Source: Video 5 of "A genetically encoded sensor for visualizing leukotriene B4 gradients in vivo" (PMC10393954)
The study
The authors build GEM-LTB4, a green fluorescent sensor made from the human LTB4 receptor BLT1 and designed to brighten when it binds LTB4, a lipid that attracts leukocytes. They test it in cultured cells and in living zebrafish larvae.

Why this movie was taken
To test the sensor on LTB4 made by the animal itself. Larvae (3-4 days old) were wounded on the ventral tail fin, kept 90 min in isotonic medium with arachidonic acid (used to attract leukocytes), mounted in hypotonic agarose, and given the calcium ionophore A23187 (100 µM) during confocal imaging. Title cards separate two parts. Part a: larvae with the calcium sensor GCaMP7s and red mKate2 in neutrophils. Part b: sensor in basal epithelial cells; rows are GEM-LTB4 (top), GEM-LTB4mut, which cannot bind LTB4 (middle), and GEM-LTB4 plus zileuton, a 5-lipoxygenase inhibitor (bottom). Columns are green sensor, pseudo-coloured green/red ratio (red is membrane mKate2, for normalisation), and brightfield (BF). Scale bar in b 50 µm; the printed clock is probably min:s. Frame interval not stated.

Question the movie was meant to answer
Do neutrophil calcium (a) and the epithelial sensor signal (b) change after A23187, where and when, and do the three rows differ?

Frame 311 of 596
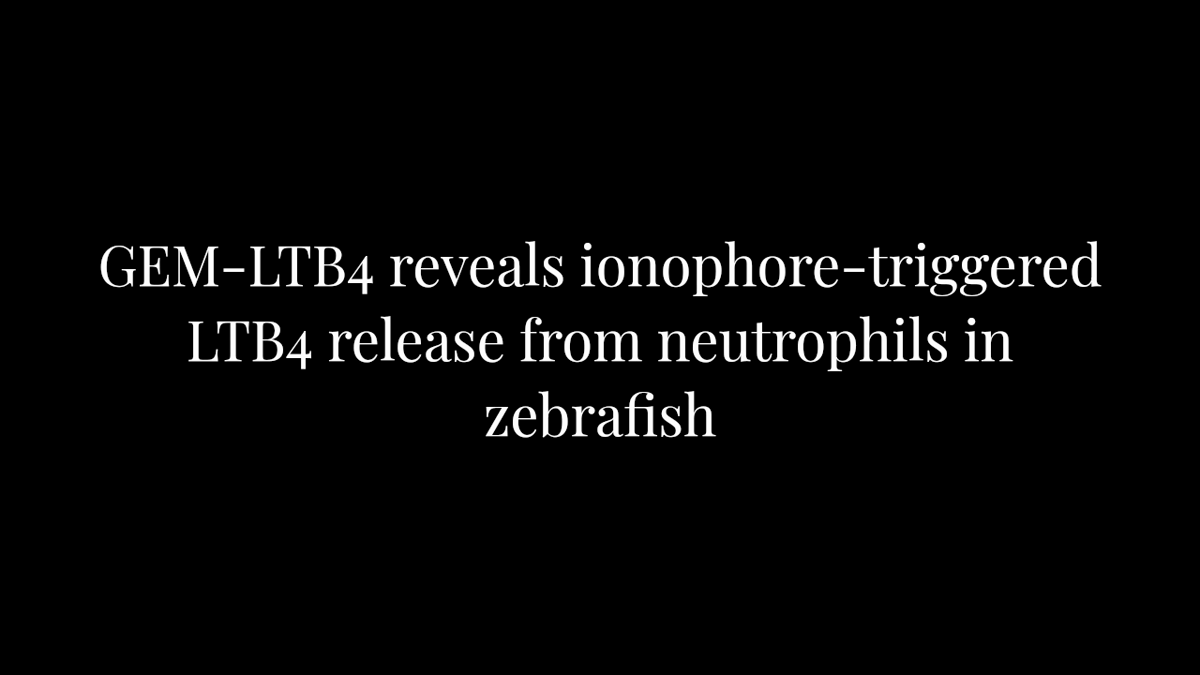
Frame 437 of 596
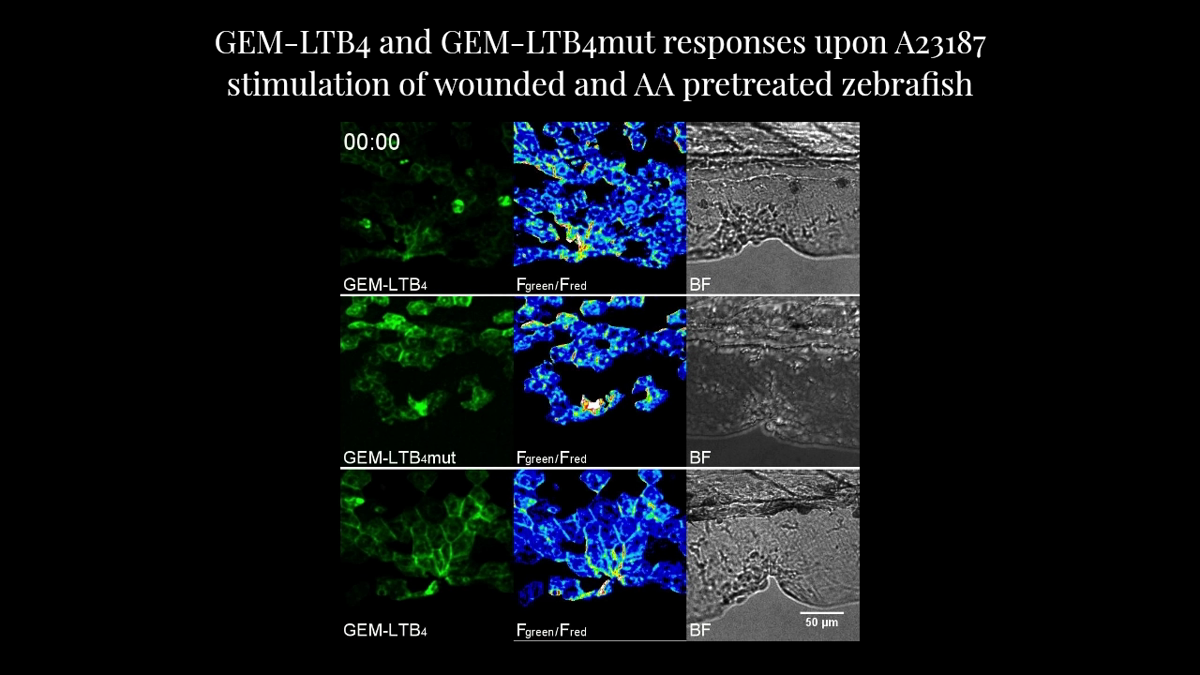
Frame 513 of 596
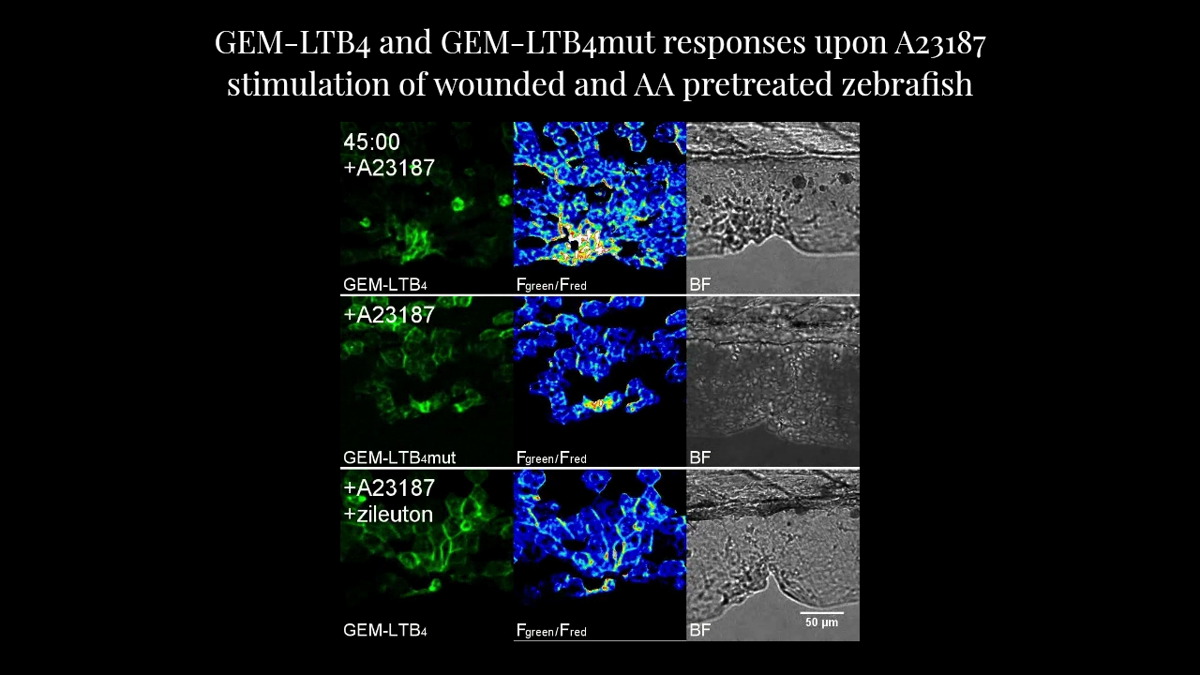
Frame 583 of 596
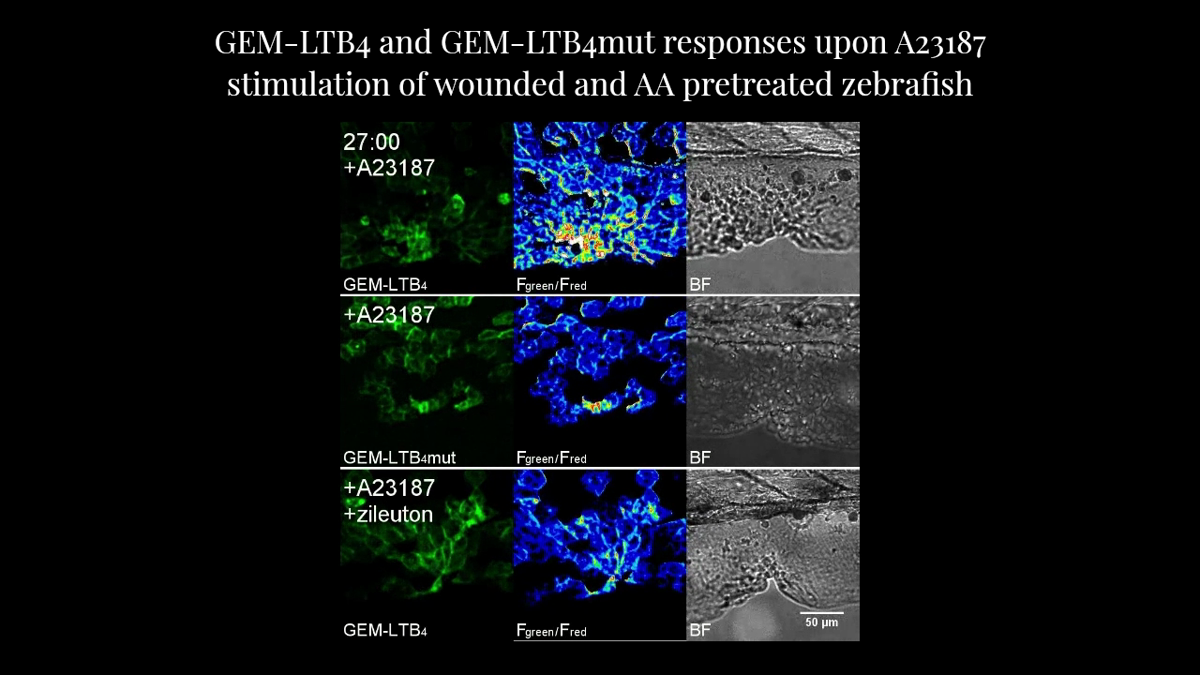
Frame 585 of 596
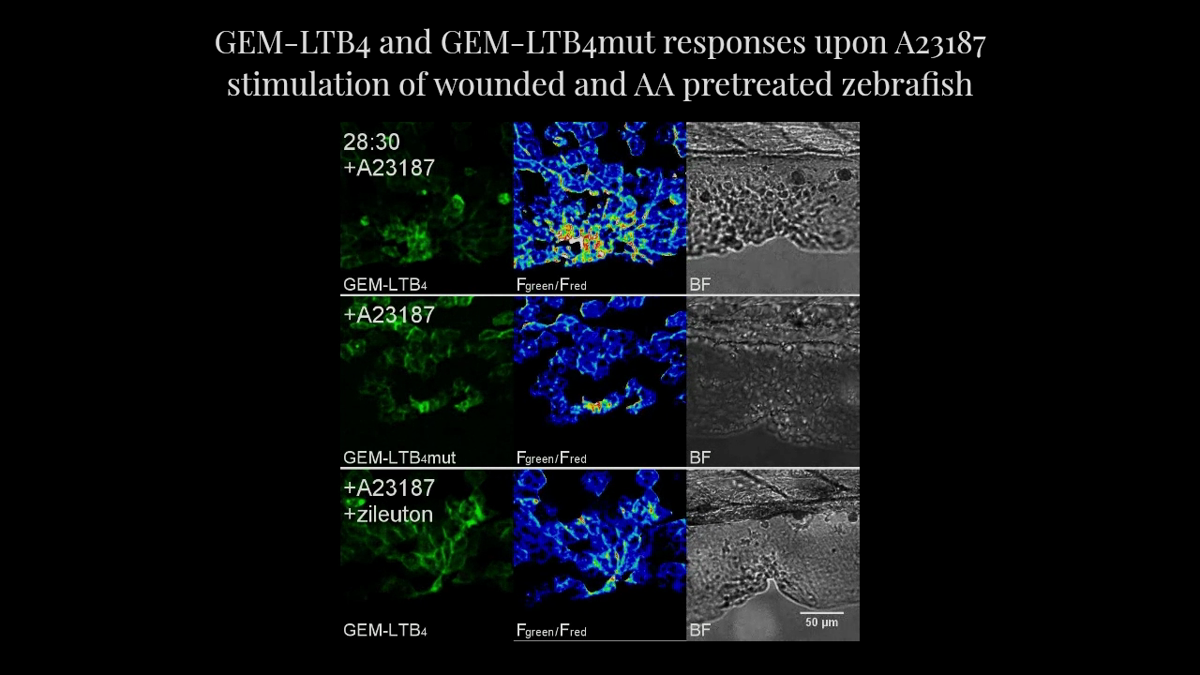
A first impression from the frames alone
LTB4 signal switches on abruptly after more than half an hour of drug exposure. The ratio is flat or slightly falling to about 40:30, turns up by 42:00, saturates in places by 45:00 and peaks at about 48:00-49:30. Steady, slow drug loading would be expected to give a gradual ramp. A sharp onset suggests a threshold: sensor affinity, a clearance mechanism being overwhelmed, a neutrophil-to-neutrophil relay, or sudden lysis or barrier failure releasing LTB4 or its precursor. Which applies is inference.

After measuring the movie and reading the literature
Wound LTB4 signal switches on abruptly, late
In the one wounded zebrafish larva shown, the signal for the inflammatory lipid LTB4 stayed flat for about 37 minutes after a calcium-raising drug was added and then roughly doubled within about six minutes; why it waited and then switched was not tested.

When a wound full of leukocytes is exposed to a calcium ionophore, one expects LTB4 within minutes. In the one sensor larva shown it was not so. The notch signal stayed flat, within about 1% noise, for some 37 minutes after A23187, then rose 109%, passing from 10 to 90% of the change between 41 and 47 minutes. The decoded green/red ratio agrees (0.6 to 1.15). A plateau followed until about an hour, then slow decline. The rise began at the notch and reached the surrounding epithelium about three minutes later. Neither control larva matches it: the mutant notch rose 5%, the zileuton notch 15% and briefly. The observation is confirmed, in 1 of 1 larva, except that the 'peak' is a plateau.

The cause is untested: no drug tracer, membrane dye, receptor block or same-larva calcium exists. Some accounts can still be weighed. The sensor alone hardly makes a step out of a ramp: it responds within a second, EC50 near 20 nM, and fits need an effective Hill coefficient of about 35. With LTB4 added outside an amputated fin, delay and rise lengthen together, unlike here.

The reader's argument that steady loading should look gradual, hence a threshold, is only partly supported, because steady loading is itself assumed. In the calcium larva, neutrophil calcium waits, after one early flash, until about 16 minutes. In the responding larva the largest brightfield change of the record falls at 39-40.5 minutes, together with the sensor; in the zileuton larva it falls at 40.5-43.5, without an LTB4 surge. I therefore favour, at about 45%, a late change in drug access or tissue state upstream of 5-lipoxygenase. Two measurements speak against it: mutant fin texture falls at that time, and texture in the calcium larva falls while calcium rises, so texture is no validated sign of ionophore arrival. Relay and lysis stay open.

The paper plots this without comment in the passages read: Fig. 4d, the mean of three, has a near-vertical edge at about 43 minutes and a second at about 80. The movie larva lacks the second; that larvae switch separately is inference. The nearest earlier work, the same wound with 50 µM A23187, reports calcium within minutes (PMC7372224), so the delay is the odd feature and may reflect preparation. Single-larva traces with calcium and a membrane dye would decide.

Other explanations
Neutrophil-to-neutrophil LTB4 relay or cooperative calcium: about 22%. For: starts at the cluster, spreads outward in about 3 min, steep. Against: the zileuton larva has a texture event too; outward spread is also expected from diffusion. Needs a receptor blocker or connexin block; not available.
Sudden lysis or barrier failure releasing precursor or admitting drug: about 22%, overlapping the leading account. For: abrupt texture change, notch apex sharpening and new round outlines at 43.5-54 min in the responding larva. Against: neutrophils stay countable in part a. Needs a membrane dye; not available.
Sensor nonlinearity alone turning a steady LTB4 rise into a step: about 3%. Fits fail. In Video 3 (1 amputated larva, suprabasal sensor), 10-90% rises run 12.6-18.1 min near the edge and about 19-32 min further in, so delay and rise grow together, unlike 37 min delay with 6 min rise here. Different geometry, so a guide rather than a calibration.
Clearance overwhelmed: about 6%, untested.
Focus, movement or pH artefact as the main cause: about 2%.

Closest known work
Nearest opened: PMC7372224 (Curr Biol 2020; passages read). Wounded ventral fin of zebrafish, 50 µM A23187, 8 larvae: calcium rises in clustered neutrophils 'within minutes', then further out, with 5-lipoxygenase translocation. Same: ionophore, wound, centre-to-outside order. Differs: LTB4 itself not measured, response in minutes, no arachidonic acid pretreatment in the passages read. What is left: the long silent period and steep LTB4 rise, which the source paper already plots in Fig. 4d without comment.
PMC10393954 (source; opened): same data.
PMC9576560 (opened, keyword passages): transcellular LTB4 in swarms; ionophore as a 1 h ELISA endpoint, no onset time in passages seen.
PMC2365427 (abstract only): A23187 in rat peritoneum, eicosanoids peak as early as 5 min.
PMC7781602 (abstract only): theory of diffusive relays.

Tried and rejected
Spliced or repeated frames: repeats are regular, onset spans several distinct images. Global focus jump: muscle texture steady in row 0. Linear or Hill ramps through the sensor: poor fits. Texture clearly preceding LTB4: not robust to thresholds and filters; claimed only as coincident. Texture as a marker of ionophore arrival: failed in part a, where it falls during the calcium rise, and in the mutant row, where it falls at 39-43.5 min. Whole-field bump in control rows: none beyond null windows, -0.019 to 0.009; the zileuton bump is local to the notch. Video 4 green, 67.6 to about 86 over about 1 h: slow; its ratio decode was not used.

